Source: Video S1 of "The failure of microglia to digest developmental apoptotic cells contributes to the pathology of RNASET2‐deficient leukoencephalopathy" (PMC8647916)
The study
The authors use zebrafish larvae carrying a CRISPR mutation in rnaset2 (allele sh532), a model of the childhood white matter disease RNAseT2-deficient leukoencephalopathy, and study how brain immune cells behave during development.

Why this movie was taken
It is a live recording of microglia and apoptotic cells in the brain at 3 days post-fertilization. Magenta should be mpeg1:mCherryCAAX, a membrane label of macrophages and microglia; green should be secreted Annexin V-mVenus, which labels apoptotic cells and was supplied by plasmid injection, so not every dying cell need be labelled. These colour assignments are inferred from the methods. Light-sheet microscopy of sedated, agarose-embedded larvae; one field, no panels. The text cites this video for mutant larvae, but the frames carry no genotype label, so the genotype is not certain. Methods give one image every 3 min for 2 h; this file has only 12 frames and no printed clock, so its exact time span is unsure. Scale bar 20 µm.

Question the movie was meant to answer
How do the microglia behave over time, and what, if anything, happens between them and the labelled apoptotic cell?

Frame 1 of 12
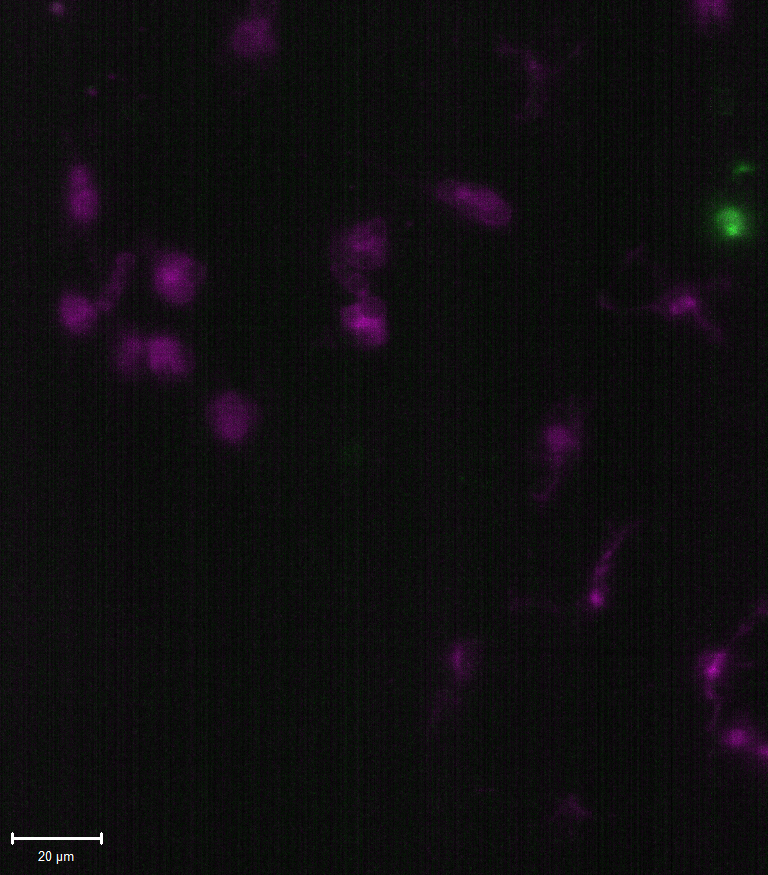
Microglia are the brain's resident macrophages. In zebrafish, they colonise the brain over the first days of life, when many developing neurons die, and other work shows that they extend processes to dying cells, engulf them and digest them in phagolysosomes. RNAseT2 is a lysosomal enzyme that degrades RNA, so its loss could leave swallowed corpses poorly digested, and crowded microglia might then be slower to move or take up more. The movie probes the earlier steps: whether microglia survey, reach and engulf a dying cell.

At the start, the mpeg1-labelled cells fall into two broad forms. Several are rounded, about 10 µm across and almost without processes, including a loose group on the side away from the dying cell; one of these neighbours a thick, blunt extension. A touching pair shows paler areas that may be phagocytic vacuoles, and a small pale-centred sphere, about 4 µm across, sits between its two cells. Other cells have small bodies and thin branches, a form suited to surveying. Rounding could reflect engorgement, immaturity or simply active phagocytosis, and does not establish genotype.

Secreted Annexin V binds exposed phosphatidylserine, marking one compact apoptotic cell and a small fragment beside it. Two far fainter Annexin V patches, one near the fragment and one alone in mid-field, could be cells at another stage of dying or out of focus. The nearest branched microglia lies roughly 20 µm from the bright corpse, and no labelled microglia visibly encloses any of these yet.

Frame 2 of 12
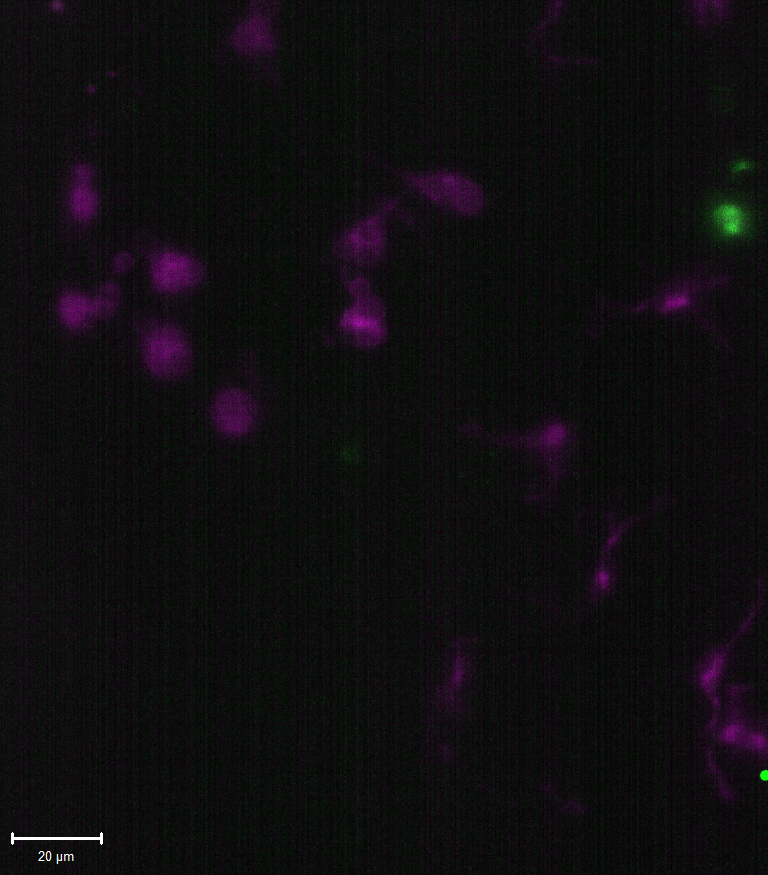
The branched microglia are actively surveying, remodelling their processes while most cell bodies hold roughly in place. Between the two frames, one mid-field cell has gained a sideways process about 20 µm long. It points away from the bright corpse but straight toward the fainter mid-field Annexin V patch, about 25 µm beyond its tip, which has brightened somewhat; this could be the start of a directed search or a chance alignment. Other cells have lengthened or redirected branches. Actin-driven extension and retraction probably underlie this.

The rounded cells are not inert either. The elongated one has shifted about 6 µm, tapering toward the touching pair, while the upper cell of that pair has put out a process toward it. The small pale-centred sphere between the pair has persisted and now stands out clearly against the lower cell; it could be a phagocytic cup or vacuole around an unlabelled corpse. In the loose group, bodies stay nearly fixed, but the blunt extension has broken up into rounded lobes.

The bright Annexin V-marked cell and its fragment persist. The nearest microglia still points a thin branch in their direction, without visible contact, so engulfment has not begun. The sharp disc newly present at the edge looks like an overlay, not a dying cell.

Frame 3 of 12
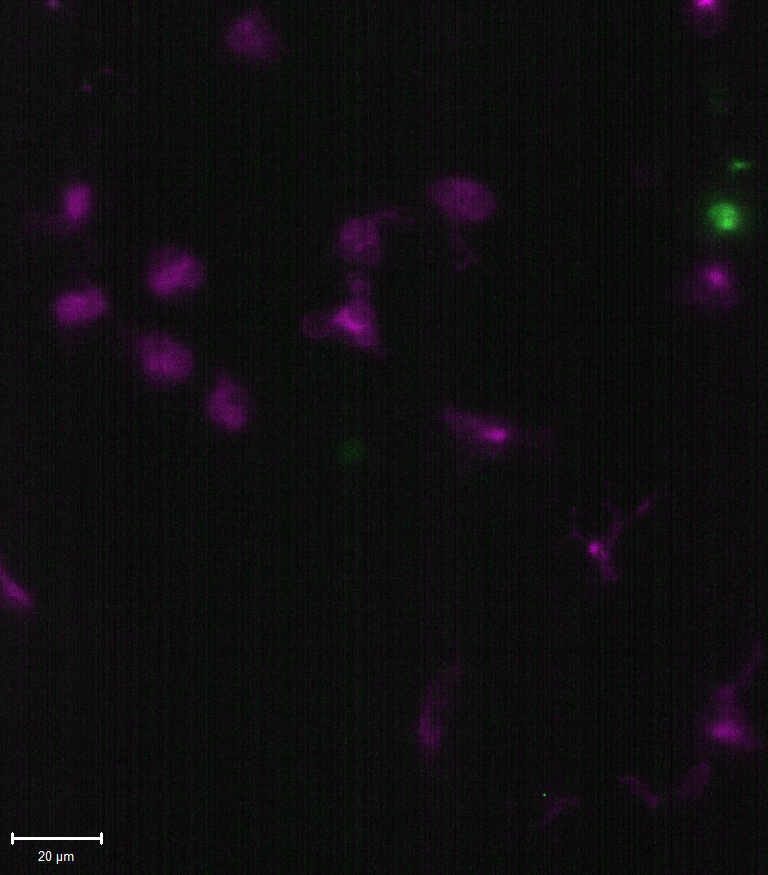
The branched microglia nearest the bright corpse has now moved toward it. Its brightest part advanced about 10 µm, while its long branches gave way to a compact, rounded body, leaving roughly 5 µm between it and the Annexin V-marked cell. This could be chemotaxis to signals from the dying cell, with the body pulled in behind an adhering branch, but random patrol is not excluded. The corpse remains outside the microglia and keeps its label.

Not all movement is toward this corpse. The mid-field cell's body slid about 13 µm along the sideways process it extended earlier, bringing it closer to the faint mid-field Annexin V patch, which has brightened by about two fifths. Branched cells therefore relocate as well as probe, more than I suggested before, and this one may be following a second dying cell. The small cell below it has grown several fine branches.

The rounded loose group barely moves, though its lobes are gone. The lower cell of the pair now bears a second, larger pale-centred sphere on its outer side, consistent with phagocytic cups or vacuoles holding unlabelled material, though membrane blebs could look similar.

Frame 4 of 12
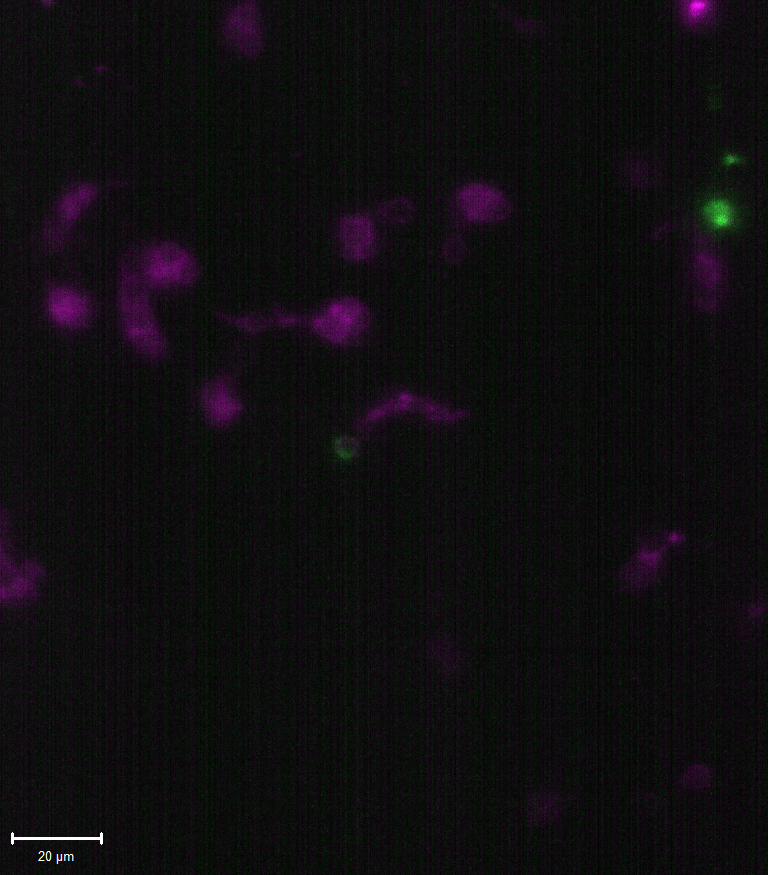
The mid-field microglia has reached the second apoptotic cell and has apparently begun to wrap it. Its body has advanced about 20 µm and stretched into an arc, and just beyond the leading tip a thin mpeg1-labelled ring, 5-6 µm across, now surrounds the Annexin V-marked body. This fits a phagocytic cup or young phagosome; other zebrafish microglia form phagosomes at the tips of long branches, and many of their cups are aborted (PMC9674339), so closure is not established. The Annexin V signal, rising since the first frame, has roughly doubled, as expected if the corpse exposes more phosphatidylserine. The fragment beside the first corpse brightens a little too, and several lower branched cells have dropped from view, so a focus shift may contribute. The cell's steady approach makes directed travel likely.

At the first corpse, the neighbouring microglia has elongated and nearly closed the gap, with pale vacuole-like areas inside, yet the corpse still lies outside it. A separate dim, round mpeg1-labelled body has become visible about 20 µm from that corpse.

The lower cell of the pair has lost both spheres and extended a process over 20 µm long, so those spheres were transient cups or blebs, or were drawn inside. Its partner's process now ends in a pale-centred loop, possibly a phagocytic cup. In the loose group, one rounded cell has stretched into a curved form, so rounding is reversible.

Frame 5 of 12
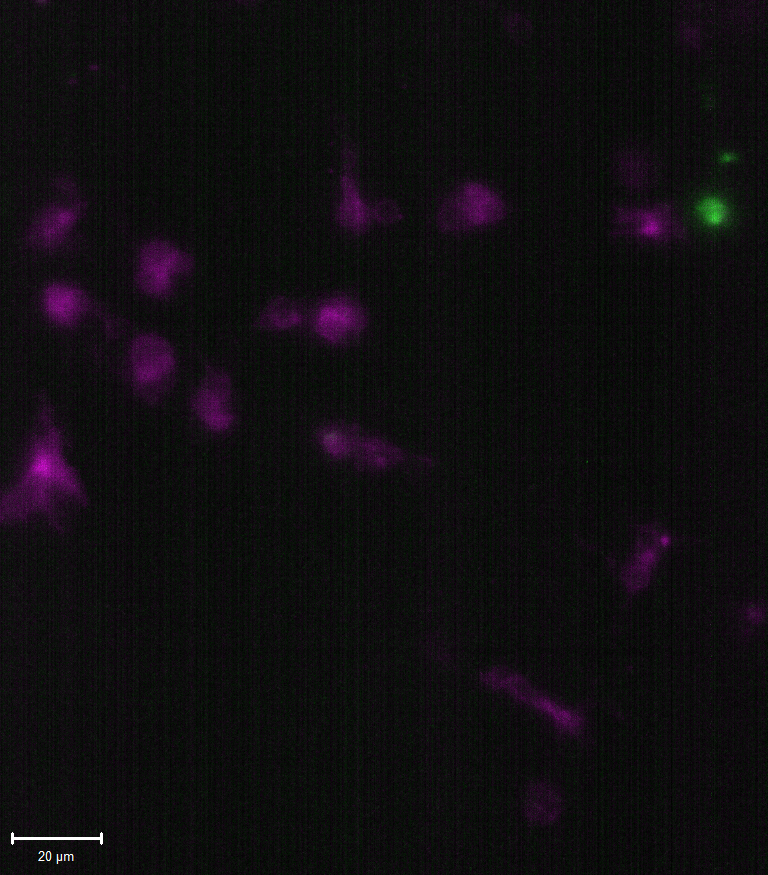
The mid-field microglia has pulled its body up to the second apoptotic cell and now appears to hold it. The body has advanced about 15 µm along the tip that reached the corpse, and the Annexin V signal sits inside its swollen leading end, wrapped by mpeg1-labelled membrane, while the rest of the cell trails behind as a shortened tail. The corpse shifted only about 4 µm, so mainly the microglia came to it. The Annexin V signal has dropped by about 60%. mVenus dimming as the new phagosome acidifies could explain this; the fragment beside the first corpse dims by about a fifth over the same step, so a focus change probably accounts for part of it but not all. Overlap in depth is not fully excluded.

The first corpse remains bright and outside any microglia. The cell beneath it is gone from that spot, and a compact microglia now lies on its flank, either the same cell repositioned by about 15 µm or another arriving. The dim round body stays in place next to this cell.

Elsewhere, the curved cell has rounded up again, and the lower cell of the pair has drawn its long process into a thick, pale-centred lobe. A broad, pointed cell has moved in about 25 µm from the edge, and an elongated cell has come into view in the lower field.

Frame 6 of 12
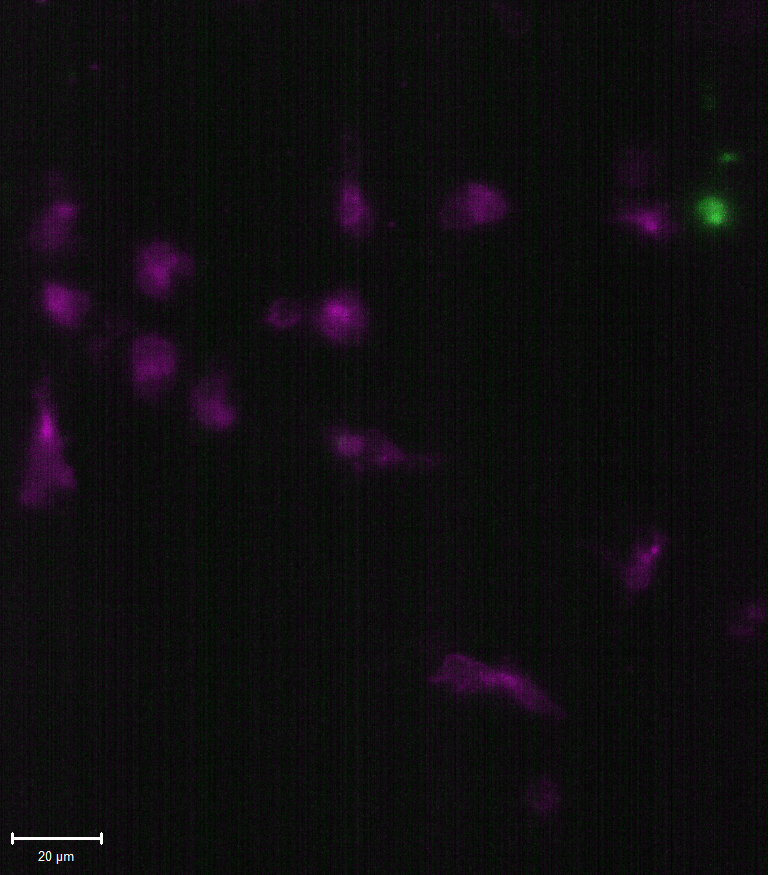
The mid-field microglia keeps the second apoptotic cell inside its swollen end, which strengthens the engulfment reading. The Annexin V signal has dimmed by a further two fifths but is still clear, and it has shifted about 2 µm together with the mpeg1-labelled end around it, as expected for cargo inside the cell. The gradual fading fits acidification of the phagosome, though a focus change remains possible, and digestion itself is not shown. A pale compartment in the trailing half could be a vacuole.

The first corpse stays bright and uneaten; its neighbour has drawn back its near edge, so proximity alone has not triggered uptake.

The elongated lower microglia is migrating, spreading a broad front about 11 µm forward while its rear follows. The pointed cell advances toward the rounded group, gathering in its wide base. The pair's upper cell has lost its loop, while the lower cell's lobe has become a pale-centred sphere, perhaps a phagocytic vacuole on an unseen neck. The rounded group hardly moves.

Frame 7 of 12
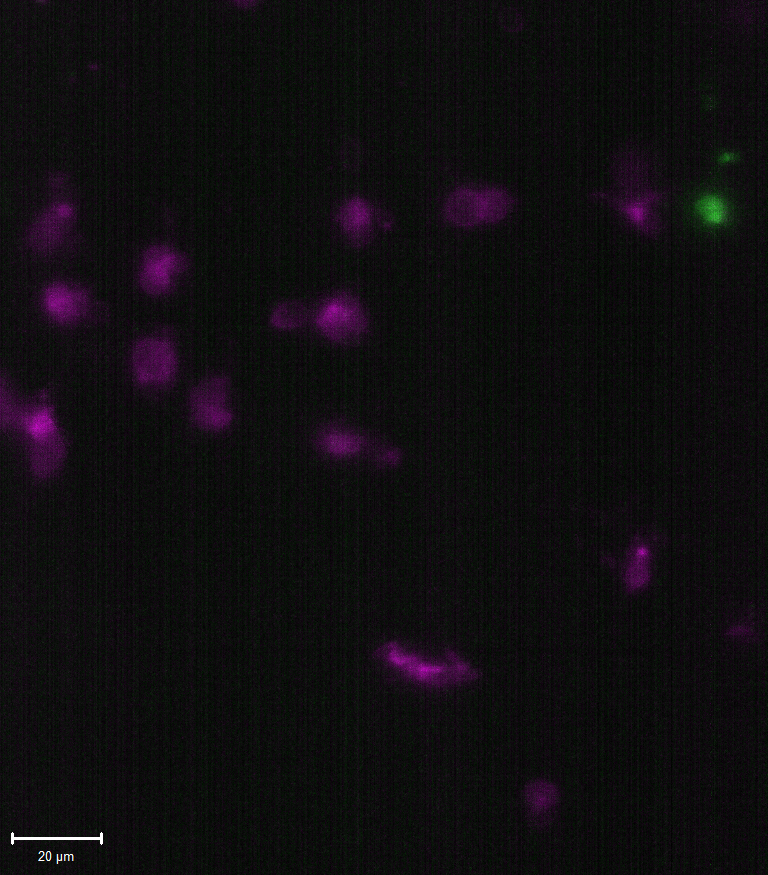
The elongated lower microglia is migrating by pulling its rear in behind an advancing front. The front has gained about 12 µm and the rear about 18 µm, shortening the cell from roughly 30 to 23 µm and concentrating its mpeg1-labelled membrane. Actomyosin contraction and release of rear adhesions probably drive this. No labelled corpse lies ahead, so its goal is unknown.

The mid-field microglia has rounded up after its probable meal, drawing in most of its tail and leaving a small trailing lobe. The Annexin V signal is now weak, about a sixth of its peak, but still lies within the rounded body, consistent with progressive quenching inside a phagosome, though a focus change is still possible. Its rounding supports a link with phagocytosis rather than a fixed cell type.

The first corpse stays bright and uneaten; its neighbour has shifted about 3-4 µm away while keeping fine processes out. A faint bridge now joins the pair's lower cell to its sphere, favouring an attached phagocytic compartment or bleb. The pointed cell has contracted beside a newcomer at the edge, while the rounded group barely moves.

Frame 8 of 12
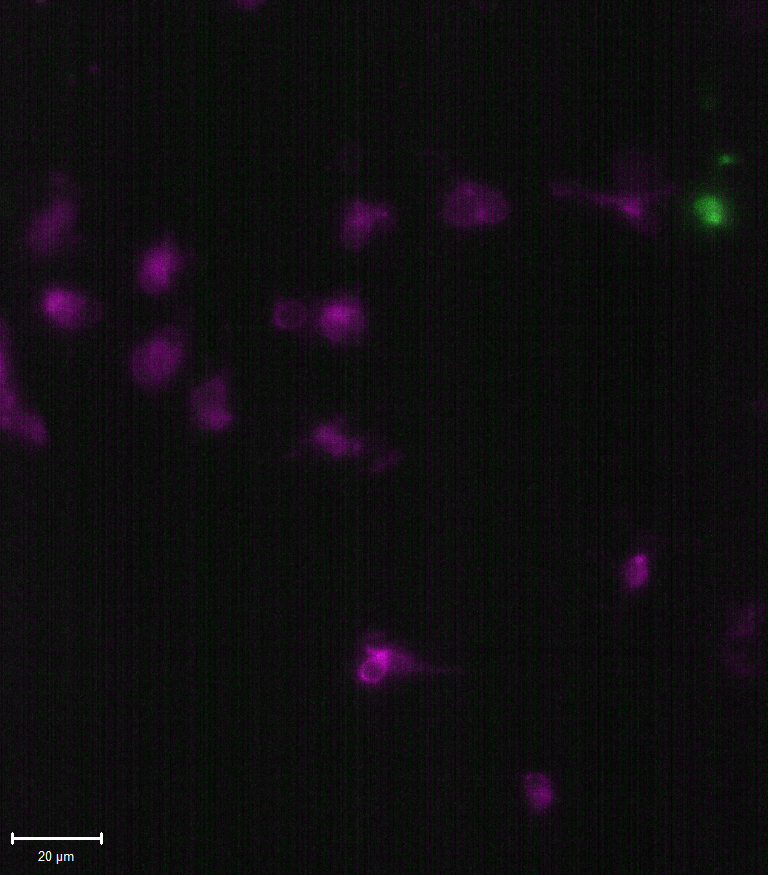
The elongated lower microglia has probably engulfed, or is engulfing, a corpse that Annexin V does not mark. One end has advanced about 4 µm and formed a sharp mpeg1-labelled ring around a dark centre, roughly 6-7 µm across, while the opposite end has thinned to a tail. Such a ring fits actin-driven membrane wrapping around a cell-sized particle, and sparse plasmid expression could leave the cargo unlabelled. A large fluid-filled vacuole or macropinosome would look similar. I called its goal unknown earlier; this target may have been it.

The mid-field microglia is losing its rounded shape and extending a fine process, suggesting that it resumes surveying after its probable meal. The pair's lower cell still has its sphere beside it, now a clearer ring.

The first corpse remains bright and uneaten, while its neighbour has sent a process about 17 µm away from it and keeps only a thin branch toward it. The cells at the edge near the rounded group have shifted outward, and their identities are no longer certain.

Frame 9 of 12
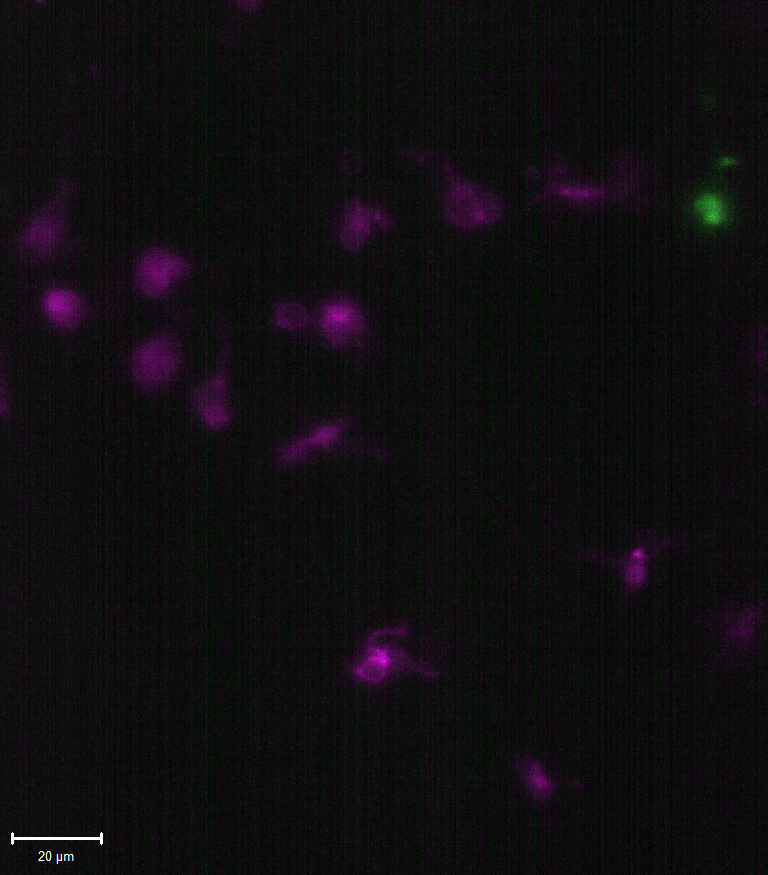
The mid-field microglia is re-polarising after its probable meal. Its rounded body has drawn out into a rod about 17 µm long as membrane fills the fine process it put out earlier, while the trailing lobe fades. The brightest part of the cell has moved only about 1 µm, so this is a change of shape more than migration. A trace of Annexin V, about a tenth of its peak, still lies in the body, so uptake has not locked this cell in a round form, although digestion of its cargo remains unseen.

The first corpse's neighbour is now leaving. Its brightest part has slid about 11 µm along the process pointing away, while the corpse stays bright and uneaten. The dim round body that has lain beside it since frame 4 has not followed, so it is probably a separate, out-of-focus cell. The departing microglia may never have recognised this corpse, or another cue may have drawn it off.

The lower microglia keeps its ring, so this is not a fleeting ruffle, while a new curved arm sweeps out above it, perhaps a second cup or simply a probing process. The pair's sphere also persists. A vacuolated cell between the pair and the departing neighbour has sent out a process about 14 µm long. One member of the rounded group has extended a blunt process, though the group's bodies barely move.

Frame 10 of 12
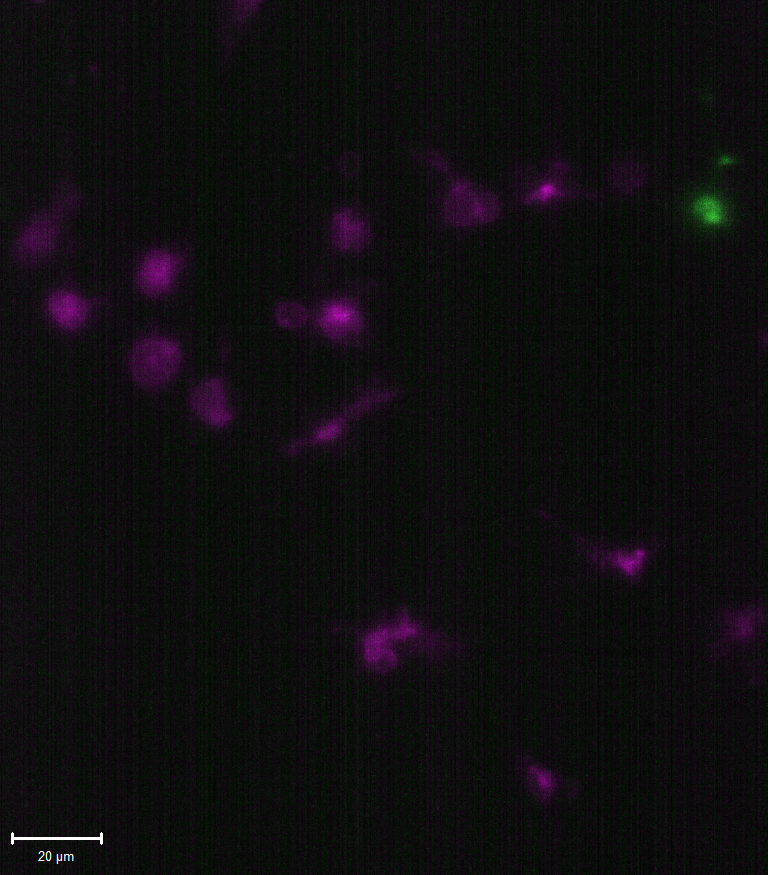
The mid-field microglia is reversing its direction. It has put out a broad new front, reaching at least 13 µm from its nearly stationary body, on the side opposite to the extension it was filling before, which is now the shorter end; its faint side branch has been drawn back. This suggests that it chooses a direction by strengthening one protrusion and retracting others. A weak trace of Annexin V still marks its body.

The first corpse's neighbour continues its departure: its brightest part has slid another 7-8 µm away, and the corpse stays bright and uneaten. Its withdrawal exposes the dim round body, about 8 µm across, as a clearly separate object that has held its place, most likely another cell lying out of focus.

The lower microglia has thickened its curved arm into a hooked body while its ring has dimmed and blurred, which could mean cargo moving inward, a reopening cup or a focus change. The small cell beyond it has swept a tapering process about 20 µm sideways.

Several rounded cells have retracted their short processes, so they probe but quickly return to round. The pair's sphere persists.

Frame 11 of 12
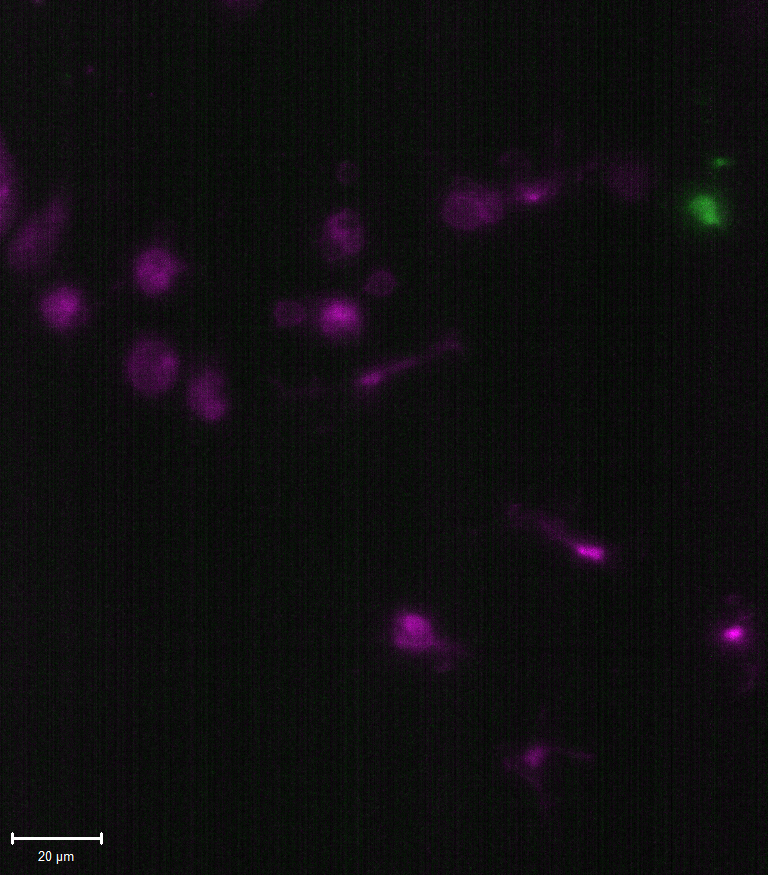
The mid-field microglia is migrating by moving its body into the front it laid down earlier. Its bright body has advanced about 15 µm and its tip about 17 µm, leaving only a faint tail, so after its probable meal it travels at full stretch. The last trace of Annexin V is no longer discernible in it. The small branched cell does the same, sliding about 9 µm along its new tapering process as its body becomes compact and bright.

The lower microglia has collapsed its hook into a rounded body about 9 µm across. No separate ring remains, which fits enclosed cargo drawn inward, but retraction of an empty cup would look alike.

The first corpse stays bright and uneaten. Its neighbour, now close to the vacuolated cell, still trails a thin strand toward the dim round body; this may be a retracting rear process or a passing contact between two cells.

The pair's lower cell has gained a second pale-centred sphere, about 6 µm across, on the side opposite the persistent one. The repeated formation suggests phagocytic cups or blebs. The rounded group barely moves, though a large cell now enters at its edge.

